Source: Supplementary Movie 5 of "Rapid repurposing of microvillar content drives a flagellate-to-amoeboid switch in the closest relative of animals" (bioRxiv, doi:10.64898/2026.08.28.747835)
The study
The authors ask how S. rosetta, a single-celled relative of animals that normally swims with a flagellum, can switch to an amoeboid form when squeezed into a thin space, and they test what calcium signalling does in this. According to the paper, the swimming form has an ovoid cell body with one apical flagellum surrounded by a collar of microvilli.

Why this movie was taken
It is part of the tests of raised calcium without deliberate confinement. Wild-type cells are filmed live while ionomycin, a drug used to raise intracellular calcium, is added at 13 s. The exact dose for this movie is not stated (75 µM was chosen as optimal in the study). Single panel, grey transmitted light; the cells carry no fluorescent marker, although the caption says transmitted light/epifluorescence. The printed clock, which appears twice in the image, runs from 0 to 69 s over 70 frames, about 1 s apart. Scale bar 5 µm.

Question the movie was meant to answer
Does the shape or surface of the cells change after ionomycin is added, and if so how, how soon, and in how many cells?

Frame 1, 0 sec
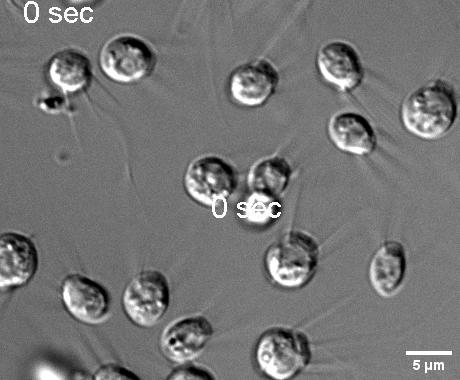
These are flagellate-form *S. rosetta* cells. In choanoflagellates generally, the apical flagellum beats to drive water past the cell, and the surrounding collar of actin-filled microvilli traps bacteria, which are then engulfed. In this form most F-actin lies in the collar: the study reports no detectable F-actin cortex beneath the membrane of the body, where cortical microtubules lie instead. Ionomycin, due at 13 s, carries calcium across membranes and should raise it throughout the cytoplasm. The test is whether that rise alone, without squeezing, triggers the response that confinement triggers, in which cells retract the flagellum, scatter and resorb the microvilli and extend protrusions (PMC10770216). No calcium or actin reporter is present, so only the shape response can be read.

Before the drug, the cells look polarised. Their bodies are ovoid to round, about 4–6 µm across, with mostly smooth outlines and no clear blebs; a few have a small uneven cap at the collar pole, probably the collar base. Many keep collars, whose microvilli fan out as faint straight lines from one pole, and a cell near the upper left extends a long, curved flagellum. Granular interiors probably hold vesicles and food vacuoles. The dark knob beside that same cell looks like attached debris or a bacterium, and it should not be counted later as a drug-induced protrusion.

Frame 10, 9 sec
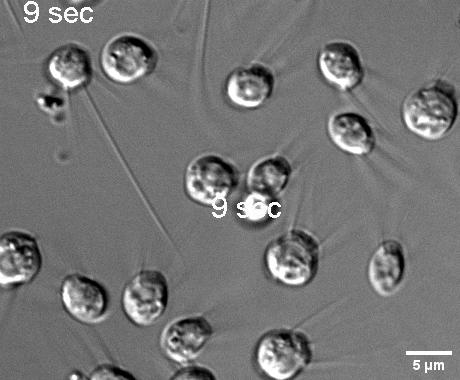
The cells are still untreated and hold their flagellate form: bodies stay ovoid to round, collars remain spread, and no bleb appears in any of them. This gives a useful baseline, showing that imaging alone has not triggered remodelling over these 9 s.

The flagella are active, however. In the cell with the debris, the flagellum is curved and changes shape until about 4 s, straightens by 6 s, swings sideways, and then lies nearly rigid and sharp at 8 and 9 s, extending roughly 20 µm. This is probably a spontaneous pause in beating, although one frame per second cannot resolve individual strokes. In other flagellated and ciliated cells, calcium controls ciliary reversal or arrest (PMC10770216), so a natural calcium event is possible here but is not measured. Because it precedes ionomycin, straightening of a single flagellum cannot by itself count as a drug effect.

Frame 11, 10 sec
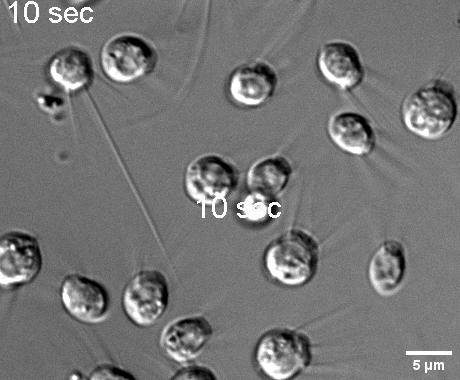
The cells remain in their flagellate form three seconds before ionomycin, with no sign of remodelling: bodies keep their size and ovoid to round shape, collars stay spread, and no bleb grows. The upper-middle cell shifts by only about 0.3 µm without deforming, probably nudged by its own flagellum or by local flow.

The long flagellum of the cell beside the debris stays extended and nearly straight, with only a slight change of angle and a gentle bend, so its probable pause in beating continues. A second flagellum, reaching in from above the field, is still beating: its far end bends to one side at 9 s and to the other at 10 s. Flagella are therefore not all arrested together, which fits cell-by-cell control of beating better than a shared stimulus.

The small uneven cap at the collar pole of a few cells, including the upper-middle one, is unchanged. It is probably the collar base, and only new growth beyond it should count as a response.

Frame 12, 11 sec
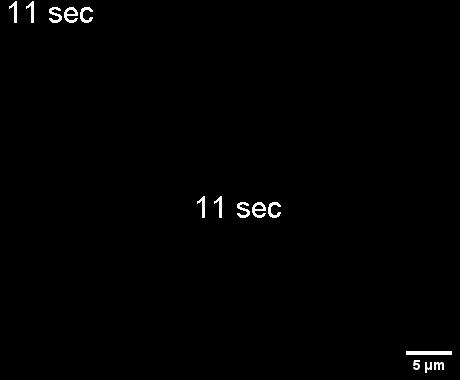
The cells' state cannot be read at 11 s: the whole field is black, with no bodies, collars or flagella, so light is not reaching the camera or the frame was blanked. This is not cell loss or lysis, which would leave debris and a grey background. It probably belongs to the handling around the ionomycin addition, nominally at 13 s, though the frame itself does not show the drug arriving.

The last usable evidence is from 10 s, when the cells were still ovoid to round, bleb-free and collared. Any change that begins during the gap can be timed only to between that frame and the first one in which cells reappear. Adding liquid can also push cells, bend flagella or shift focus, so displacement or a flagellar change alone would be weak evidence for calcium. New blebs or altered cell outlines in many cells would be stronger.

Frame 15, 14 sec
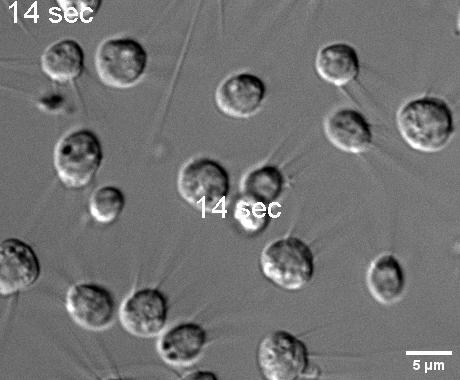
The cells come through the addition gap still in flagellate form: one second after the nominal ionomycin addition, most bodies are round to ovoid with nearly smooth outlines, and many collars still fan out as straight microvilli. There is no widespread blebbing, collar retraction or lysis, so adding the liquid has not by itself collapsed cell architecture. The addition has shifted the cells, though, and brought in two that were not there before, a large one with dark inclusions and a small one beside it; these have no untreated record.

This early lack of response says little about calcium sensitivity. The drug must first mix and diffuse to each cell, then calcium must rise and act on the cytoskeleton, probably over several seconds. The blank period covers 11–13 s, so any very brief response within it would be missed.

One cell at the lower edge has a small rounded bulge beside its collar. It could be an early bleb, but also a collar base or attached particle, so only its growth would count. A long flagellum from above the field lies nearly straight, but flow or spontaneous arrest could explain that.

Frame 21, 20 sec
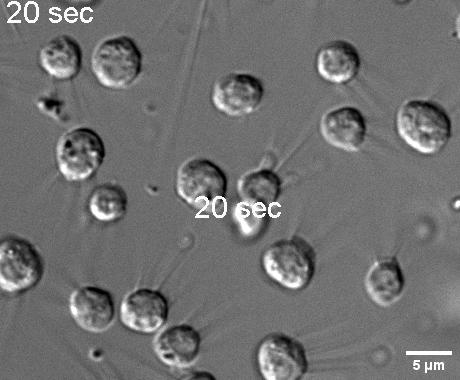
Seven seconds after ionomycin, the first candidate surface responses are local and lie at the collar pole, while most bodies remain round to ovoid and keep their microvilli. The upper cell of the central touching pair gains a small rounded structure beside its collar by 15 s, and a second becomes clear at its apex by 18–20 s. The small ovoid cell at lower right broadens and flattens its apical end mainly between 19 and 20 s, with collar bases flaring at the corners. Calcium may be altering actin support or contraction near the collar, letting membrane bulge there first, but calcium is unmeasured.

Other explanations remain: small round particles now drift among the cells, so a rounded body at a collar could be attached material or a shed vesicle, and focus has shifted slightly. The lower-edge bulge noted at 14 s is faint at 15 s and gone by 16 s, so it was not a growing bleb. The long flagellum from above bends at 15–16 s, then straightens, so it was not permanently locked straight.

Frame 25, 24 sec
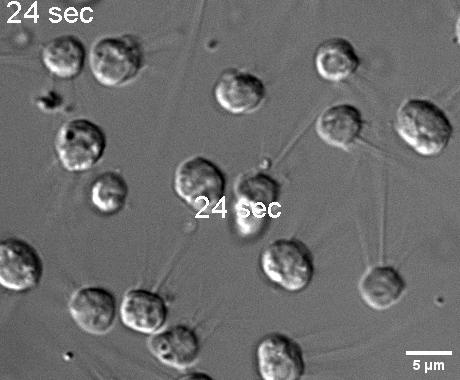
Eleven seconds after ionomycin, the clearest change is in the apical apparatus: several flagella now lie straight and still. The small lower-right cell, the cell left of the large right-hand one, the upper cell of the central pair and the middle cell of the lower trio each show a sharp, straight apical extension, most of them from 20–23 s, that keeps its line from frame to frame. A beating flagellum would move or blur at this rate, so this probably marks calcium-linked arrest, although tilting helps bring the first two into view. The small lower-right cell also becomes shorter and rounder, with long microvilli spreading on either side of its flagellum.

Surface changes appear in a few more cells, mostly at or near the collar pole. The larger cell of the upper-left pair develops an uneven, folded edge from 22 s, with a thin lip projecting from its flank by 23–24 s. The upper-middle cell gains a shallow rounded bulge on its upper margin, and the middle trio cell's collar end flattens into a shelf. These are plausible early blebs or ruffles. The apical body on the central pair shrinks to a compact bead instead of growing, which favours a particle or vesicle over an expanding bleb. Most other bodies remain smooth, so the response is not yet general.

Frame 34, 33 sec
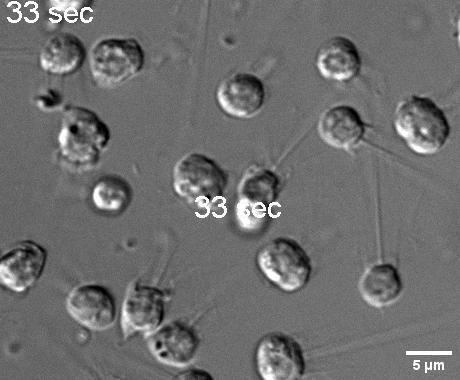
The cells' surfaces are now remodelling quickly and out of step, 13–20 s after ionomycin. The upper-middle cell throws out a pointed flap at 27–28 s, then is nearly round again by 31–32 s. The larger upper-left cell sweeps a thin, tapering sheet along its flank, perhaps with its flagellum along the edge, which becomes a broader pale fringe. The left cell with the dark inclusion turns ragged and notched from 28 s, and the middle trio cell gains sheets beside its collar and a pointed basal corner. The small cell near the inclusion-bearing one is briefly spiky, the left-edge cell turns angular, the upper cell of the central pair becomes angular at its apex, and the large right-hand cell starts to notch near its collar: about eight of some seventeen.

Flaps of 1–2 µm appearing within a second seem fast for actin assembly alone, so pressure-driven blebbing, with membrane collapsing into folds, probably contributes. The bead by the central pair drifts away, so it was not an attached bleb.

Collars are retracting too. The small lower-right cell's microvilli, about 5 µm long at 24–26 s, are stubs of roughly 1.5 µm by 31–33 s, while its flagellum stays long, straight and sharp beside them, so defocus does not explain the loss. Microvilli and flagellum are therefore lost separately. The cell left of the large right-hand one likewise keeps its flagellum but is left with short spikes at the collar pole.

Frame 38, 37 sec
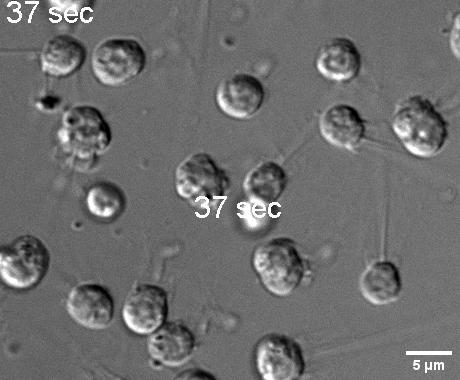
The response is spreading and changing form 20–24 s after ionomycin: sheet-like flaps give way to rounding in some cells, while rounded bulges appear in others. The middle trio cell draws in its flank sheet and basal point by 35 s and is nearly smooth and round by 37 s, so its flaps were transient. The upper-left cell loses its fringe too. Meanwhile the large right-hand cell becomes knobbly at its collar-side margin, the lower-central cell puts out a cluster of small round buds at its collar side by 35–36 s, the central cell gains clustered bulges, the right trio cell is briefly pointed at 34 s, and the left-edge cell turns from angular to lobed. About eleven of seventeen have now changed. These look like blebs, probably pushed out by uneven contraction of actin at the membrane; in the study's companion F-actin movie, collar actin shortens and the body rim brightens within about 4 s of ionomycin.

Flagella are now failing in some of the same cells. The middle trio cell's straight apical extension thickens from 32–33 s and bends sharply by 35–36 s. The right trio cell repeats this about 1–2 s later, and a similar pale end grows beyond the upper-middle cell. The step-by-step thickening of one straight line favours a swelling, folding flagellum over clumped microvilli. The small lower-right cell keeps its straight flagellum, but only stubs of its collar.

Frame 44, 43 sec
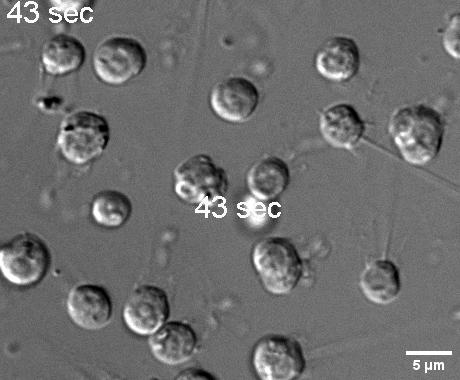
Twenty-four to thirty seconds after ionomycin, the cells are still reshaping, but several are rounding up again, so the flaps and blebs look like a passing state. The left-edge cell loses its lobes and becomes nearly round. The cell with dark inclusions throws out thin spikes and ragged folds until about 41 s, then draws most of them in. The large right-hand cell's knobs become a ruffled fringe by 41 s, then broader lobes by 43 s. In other cells, blebs are thought to retract when a cortex re-forms inside them and pulls the membrane back (PMC4632591), which may explain this smoothing.

The central cell stays the most irregular: its flaps are longest at 40–41 s, then a ring-like body sharpens at its margin by 42–43 s. This could be a swollen vacuole, membrane closing around fluid, or a bleb seen face-on.

More flagella are lost as bodies round. The middle and right trio cells' bent, thickened extensions each resolve into pale beads. The upper cell of the central pair holds its extension straight until about 39 s, then it bends and thickens. The inclusion-bearing cell shows a straight flagellum at 37–40 s that gives way to a thin curve with a pale body by 42 s. These repeats favour swelling and breakup of the flagellum. In contrast, the cell left of the large right-hand one keeps a long, straight flagellum, though only short spikes remain of its collar.

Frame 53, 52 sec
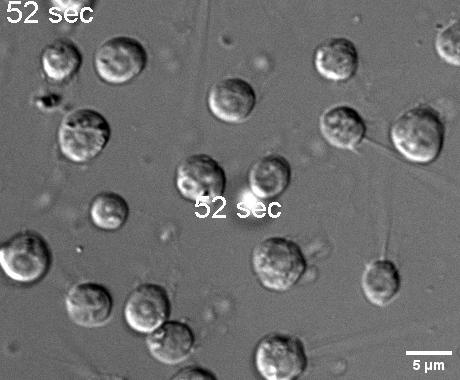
The cells' surface activity is subsiding 30–39 s after ionomycin: flaps and lobes are drawn back and most bodies return to smooth, rounded outlines. The large right-hand cell loses its lobes almost at once, by 44–46 s, while the central cell smooths more gradually and is nearly round by 52 s. The cell with dark inclusions also loses its last folds. Re-formed cortex pulling membrane back probably explains this. Falling calcium may help: in the study's companion reporter movie the ionomycin signal fell about halfway back within roughly 30 s, but calcium is not measured here. The central cell's ring-like body stays inside the smoothed margin, favouring a vacuole over a bleb.

Some cells lag. The lower-central cell bulges unevenly at 46–48 s before becoming broader, rounder and coarsely granular, with stalked, bulbous ends at its apex. The upper-left cell by the debris narrows at 46–49 s, then rounds, and the microvilli that ran to the debris disappear by about 52 s, a late response bringing the total to about twelve of seventeen. The small lower-right cell keeps its flagellum straight but gains a blunt basal point.

Swollen flagellar remnants begin to come free. The middle trio cell's beads hold their place until about 49 s, then draw together and start to drift, and the swollen end beyond the upper cell of the central pair also moves off. The right trio cell's pair stays put, so it may still be tethered.

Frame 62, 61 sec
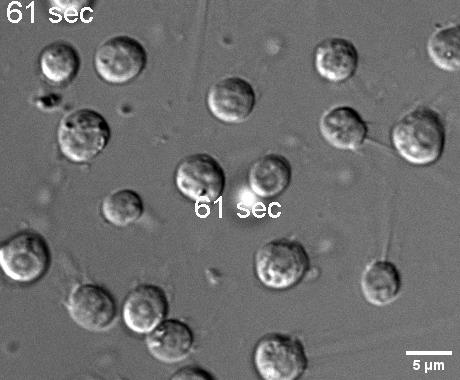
Thirty-nine to 48 s after ionomycin, most early responders have settled into a rounded, quiet state with smooth or only slightly uneven margins. They are also stiller than before the drug: in several, including the upper-middle and large right-hand cells, frame-to-frame movement of the body falls to roughly a third of its untreated level, as expected if their flagella no longer jostle them.

One cell is only now starting. The left trio cell, smooth until about 56 s, exposes its collar as it shifts and probably tilts at 57–58 s; a bright swelling then forms at the collar base, and by 59–61 s a pale, thickened body stands where a straight extension had been, beside a ragged collar edge. This repeats the flagellar swelling seen earlier in its neighbours. The small lower-right cell keeps its straight flagellum and collar stubs while its basal point softens.

Shed flagellar material is now moving between cells. The beads that arose on the middle trio cell's flagellum, merged into one pale body, drift about 2–3 µm and by 57 s close in on the small cell right of the left-edge cell, so that body probably comes from the trio cell rather than being this cell's own flagellum. The small cell itself moves about 1.5 µm. The right trio cell's paired beads move away together by about 3 µm after 58 s, so they too have probably detached.

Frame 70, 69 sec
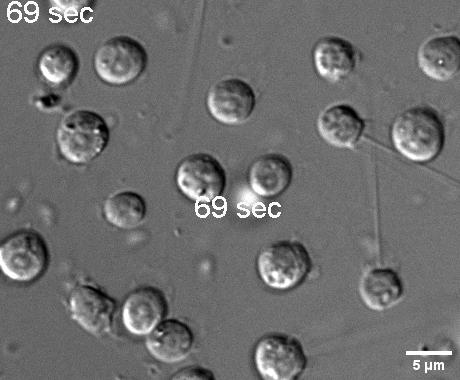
Ionomycin-treated cells are still entering the blebbing state 48–56 s after the drug, so the response is staggered from cell to cell. The left trio cell, whose flagellum swelled at 59–61 s, turns angular by 64–65 s, then elongates and grows ragged flaps at both ends by 69 s: its flagellum swells first and its body reshapes a few seconds later. The upper-right cell pushes out a pointed corner by 68 s, with small irregular projections a second later. Both repeat the earlier flap phase, bringing visible responders to roughly fourteen of seventeen. Different drug uptake or calcium thresholds could explain the delay, although tilt may contribute.

Early responders such as the central and large right-hand cells stay nearly smooth, so blebbing lasts seconds to about ten seconds per cell and is followed by rounding. Their collars and flagella have not come back. The small lower-right cell tilts back so that its long, straight flagellum is sharp again above a stubby collar, and the cell beside the large right-hand one also keeps its flagellum.

The pale bodies near the small left cell and above the right trio cell now drift free. Because each was seen to form on a swelling flagellum, they are more likely shed flagellar remnants than unrelated particles.

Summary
*S. rosetta* flagellates keep most of their F-actin in the collar and, according to the study, have no detectable F-actin cortex; ionomycin tests whether raised calcium alone can change that form. Before the drug (0–10 s), bodies were mostly smooth and flagella flexed or paused. The image was blank from 11 to 13 s, and the addition shifted cells and brought new ones into view. At 14 s most cells were still flagellate. By 20–24 s several flagella lay straight and still, with ambiguous changes at the collar pole. Unmistakable flaps, notches and spikes followed at 27–33 s, while at least one cell shortened its microvilli from about 5 to 1.5 µm. Blebs and lobes spread at 35–43 s, and in several cells the flagellum thickened, bent and broke into pale beads that later drifted off. Most early responders were smooth by 52–61 s, while the left trio cell and upper-right cell began later, at 57–69 s. Smoothing was not a return to baseline: these cells ended round, still, and mostly without visible collar or flagellum. Formation and contraction of an actin cortex probably explains the blebbing and rounding, but neither calcium, actin nor myosin was imaged here.

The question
Yes, cells change after ionomycin: collars shorten, smooth surfaces form irregular flaps and blebs, then the bodies round up. Possible changes start 5–11 s after addition, and clear ones 14–20 s after. Roughly fourteen of seventeen cells changed visibly by 69 s, at different times; this count is approximate because cells moved and tilted. The movie answers partly. Timing and shape change are clear when 0–10 s is compared with 27–43 s and 69 s, but there is no solvent-only control or calcium readout here, so calcium as the cause is not shown. In the study's companion reporter movie, ionomycin about doubled the calcium signal, which fell halfway back in roughly 30 s as brief blebbing ended, so calcium is a likely cause. Crawling or a sustained amoeboid form is not shown.

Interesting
First, blebbing is brief and staggered; the central cell is lobed at 43 s but nearly smooth at 69 s, while the left trio cell starts only as others finish. Cells may differ in drug uptake or calcium threshold. I am fairly sure of the timing, not the cause. Imaging calcium and F-actin together, with myosin inhibition, would test this.

Second, the flagellum of several cells swells, bends and beads, and the remnants come free, most clearly in the middle and right trio cells at 32–61 s. In *Chlamydomonas*, calcium entry near the flagellar base triggers severing and shedding (PMC5068960); something similar is possible here, or membrane swelling around a collapsing axoneme. Confidence is moderate for swelling and release, low for mechanism. Membrane and tubulin labels would distinguish them.

Third, collar and flagellum can be lost separately. The small lower-right cell and the one beside the large right-hand cell are left with collar stubs but keep long, straight flagella to 69 s. Confidence is good for the first cell, whose flagellum stayed in focus while the microvilli shortened. Labelling microvillar actin and the axoneme in the same cells would test whether calcium acts on each at a different threshold.

